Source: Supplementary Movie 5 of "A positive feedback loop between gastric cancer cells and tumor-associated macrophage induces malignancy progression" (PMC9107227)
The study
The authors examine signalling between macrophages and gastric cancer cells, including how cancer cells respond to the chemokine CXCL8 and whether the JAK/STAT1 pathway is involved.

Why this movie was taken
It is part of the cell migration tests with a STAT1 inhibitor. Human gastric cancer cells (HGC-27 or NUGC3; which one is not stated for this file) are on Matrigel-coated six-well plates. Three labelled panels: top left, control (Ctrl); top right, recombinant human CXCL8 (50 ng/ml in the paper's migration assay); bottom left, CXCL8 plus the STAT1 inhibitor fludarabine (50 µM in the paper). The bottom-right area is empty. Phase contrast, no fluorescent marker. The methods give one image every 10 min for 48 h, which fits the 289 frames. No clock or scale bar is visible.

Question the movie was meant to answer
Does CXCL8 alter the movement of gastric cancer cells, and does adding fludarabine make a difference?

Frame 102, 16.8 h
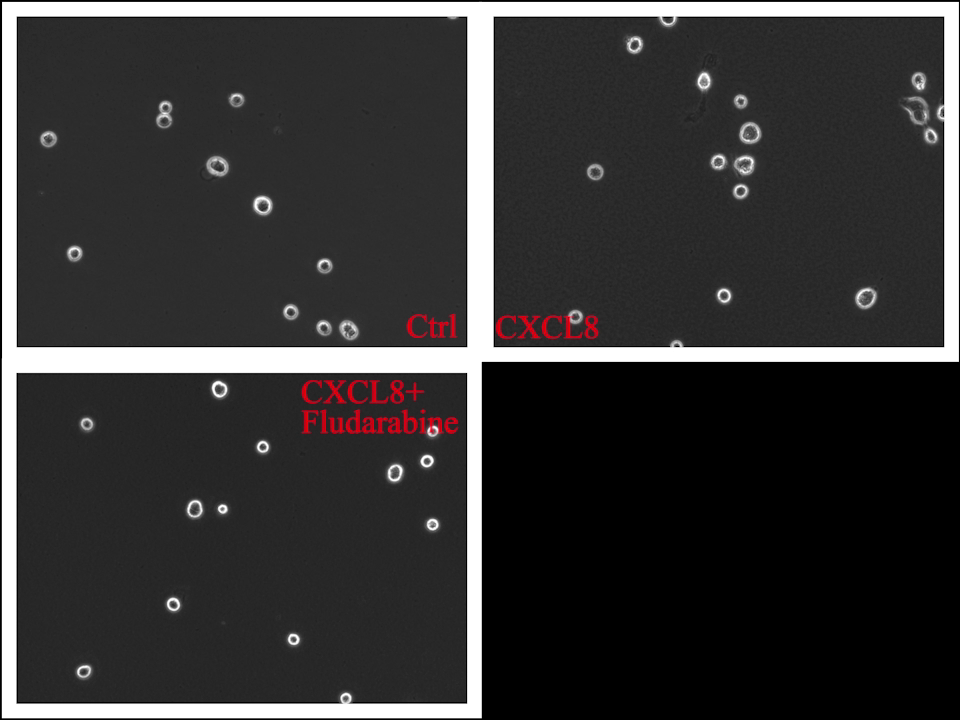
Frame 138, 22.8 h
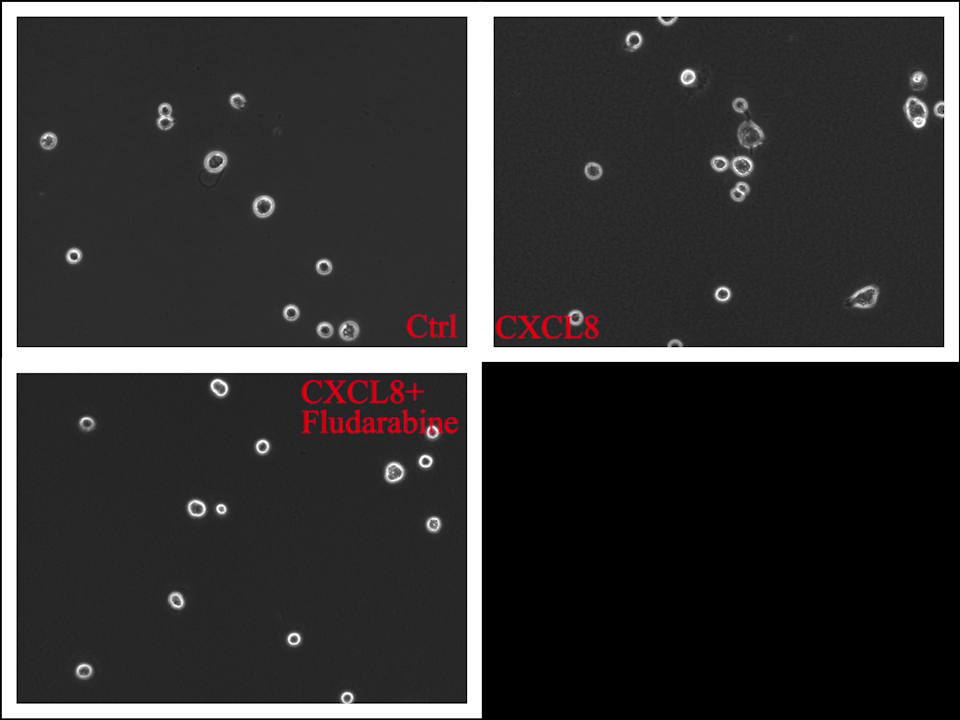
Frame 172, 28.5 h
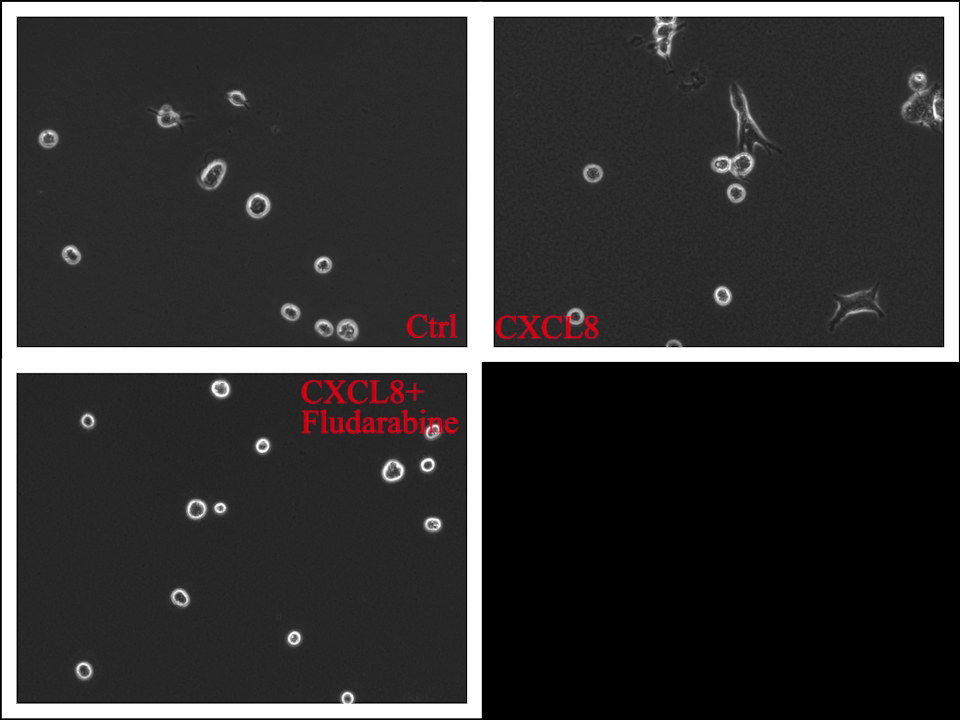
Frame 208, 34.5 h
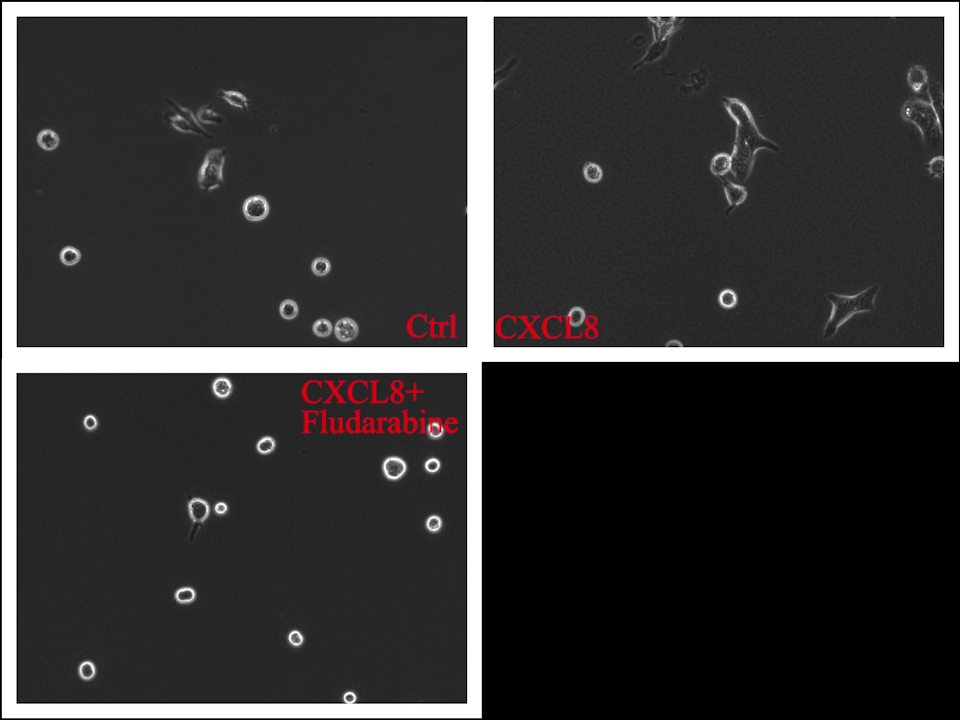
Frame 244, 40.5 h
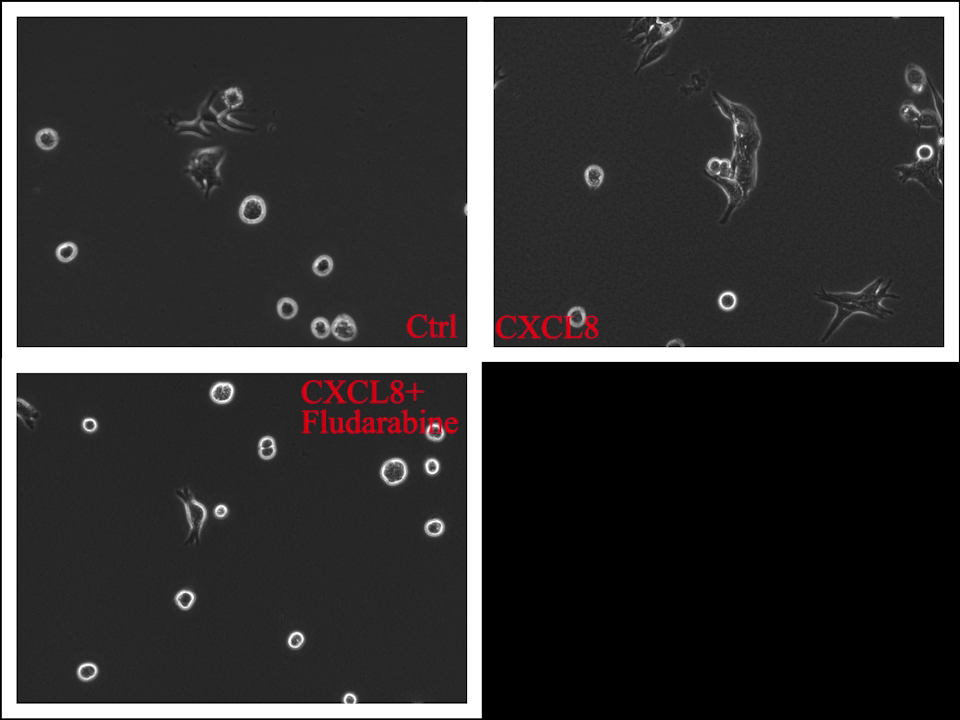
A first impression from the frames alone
Spreading without added CXCL8 starts almost together in one local cluster. Seen: three neighbouring control bodies, the spiky pair, the adjacent single cell and the large oval, begin lasting protrusion within a few hours (about 26.5-30.5 h). The former trio and the lower control cells stay largely round for most or all of the remaining movie. Inference: spreading may be switched on locally, by a secreted factor reaching threshold among neighbours (endogenous CXCL8 is one candidate), by direct contact, or by matrix remodelling. A locally thinner or stiffer patch of Matrigel would give the same pattern and would also weaken comparisons between single fields.

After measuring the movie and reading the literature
Three neighbouring untreated cancer cell bodies spread together
In one untreated field 3 of 10 gastric cancer cell bodies, all neighbours, flattened out over about eight hours while the rest stayed mostly round, but their closest neighbour did not join in, the grouping was not seen in the one other untreated field that could be tested, and the cause is untested.

No test of cause was possible here: the movies have no gel label, receptor blocker in controls, wash-out or replicate fields. What can be checked is whether a local group exists, how closely timed it is, and whether it recurs.

The group exists. In the control field, shown as NUGC3 in Fig. 4B, 3 of 10 bodies spread clearly and all three are neighbours. Only four of the other 119 triples are tighter, P = 0.04, or 0.02-0.03 with other body counts. That test was chosen after seeing the pattern; a second, relating onset difference to distance, gave P = 0.26.

The start is less simultaneous than described. The upper pair shows spikes at 23-25 h, withdraws them, and spreads from about 26.5 h. The upper single cell has short spikes from 24 h but elongates lastingly only at about 34 h, after dividing. The oval, made of two cells, shuttles between two dents from about 14 h, stretches near 28 h, rounds up, and spreads from 30-32 h.

Two features speak against a shared trigger. The former trio, the oval's closest neighbour, stays round apart from a brief notch, and the most crowded cells, at the lower right, stay mostly round. NUGC3 CXCL8 release is about 105 pg/ml in normal oxygen, nearly 500 times below the added dose, though levels beside cells are unknown.

Recurrence is thinly tested. Other controls show a few late, scattered spreaders, and the one with enough to test is not clustered (P = 0.40). The three CXCL8 panels are not clustered by the same test. Against my reading, this movie's CXCL8 panel has a distance trend (r = 0.42, P = 0.02), with bodies that touch or merge, and an unscored si-CXCR1/2 panel may hold another local group. Larger bodies spread earlier in two of three CXCL8 panels, so size may matter.

I favour spontaneous spreading with a chance group, at about 55%. A gel patch remains a real alternative; ring sharpness gave no sign of one but measures height poorly. Mixed round and spread tumour cells in Matrigel are known (PMC3338483), as are neighbour effects through strained gels (PMC2711623). What is left as new is one described group.

The practical point is that one local group makes up all the clear spreading in this control, so comparing single fields is uncertain. Onsets were scored by eye and unblinded.

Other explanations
1. Local patch of thinner or stiffer gel (about 25%). For: would give a local group; cells near a rigid support spread in Matrigel (PMC3338483); dents show the gel deforms. Against: ring brightness and edge sharpness at frames 1, 61 and 141 do not set the spreaders apart, a weak proxy for height; the trio, 57 px from the oval, stays round. Untested: thickness and stiffness.

2. Contact or gel-strain coupling (about 13%). For: neighbours influence one another through strained gels (PMC2711623); in this movie's CXCL8 panel nearby, partly touching bodies spread in succession (r = 0.42, P = 0.02). Against: the three control bodies are 71-79 px apart and not touching when spreading begins; the closest neighbour does not respond; r = 0.09, P = 0.26 in this panel. Untested: gel displacement.

3. Secreted factor reaching threshold, including the cells' own CXCL8 (about 7%). For: the paper reports NUGC3 CXCL8 release. Against: about 105 pg/ml in normoxic medium against 50 ng/ml added, nearly 500-fold less, though local levels in this culture are unknown; the densest cells stay mostly round. Untested: blocking or wash-out.

4. Body size, as a contributor. Area against onset: rho = 0.11, P = 0.76 in this panel (two adjacent lower-right cells share one merged outline, so their areas are overstated). In 2 of 3 CXCL8 panels larger bodies spread earlier (rho = -0.79, P = 0.01; -0.61, P = 0.02), not in the third (-0.08). Here the former trio, the largest single body at frame 49 (452 px), stays round.

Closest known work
Nearest, passages read: PMC3338483. Glioblastoma cells near the rigid support of Matrigel spread, those higher stay round, and both types coexist at the lowest plane. Same: mixed round and spread tumour cells in Matrigel. Differs: 3D, glioblastoma, no neighbour timing.

PMC2711623 (passages read): cells on strain-stiffening fibrin influence neighbours hundreds of microns away; on polyacrylamide, communication reported only within 50 microns. Differs: fibroblasts and stem cells, shape and orientation, not onset timing.

Search abstracts only, not opened: PMC6369430 (spreading onset kinetics and stiffness); PMC7053615 and PMC2409768 (autocrine CXCL8 in glioblastoma motility and lung cancer growth).

Left as new: only the description of one local group of 3 of 10 NUGC3 bodies with their timings. Two targeted searches found no report of it.

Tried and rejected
Automatic onset from outline solidity: missed or mis-timed thin processes and linked merged bodies, so onsets were scored by eye. Duplicate control frames: none found. Focus or illumination patch: not seen, but weakly tested; ring sharpness does not separate the spreaders and background rises only 4 grey levels across the panel at frame 1. Size as sole cause: no relation in this panel, but a relation in two CXCL8 panels. Clustering elsewhere: none by the first-three test in the four other panels scored, but r = 0.42, P = 0.02 by the distance test in one of them. The CXCL8 panel of this movie was scored for 9 bodies, a subset of the 13 tracked. Inhibitor and si-CXCR1/2 panels were not scored.

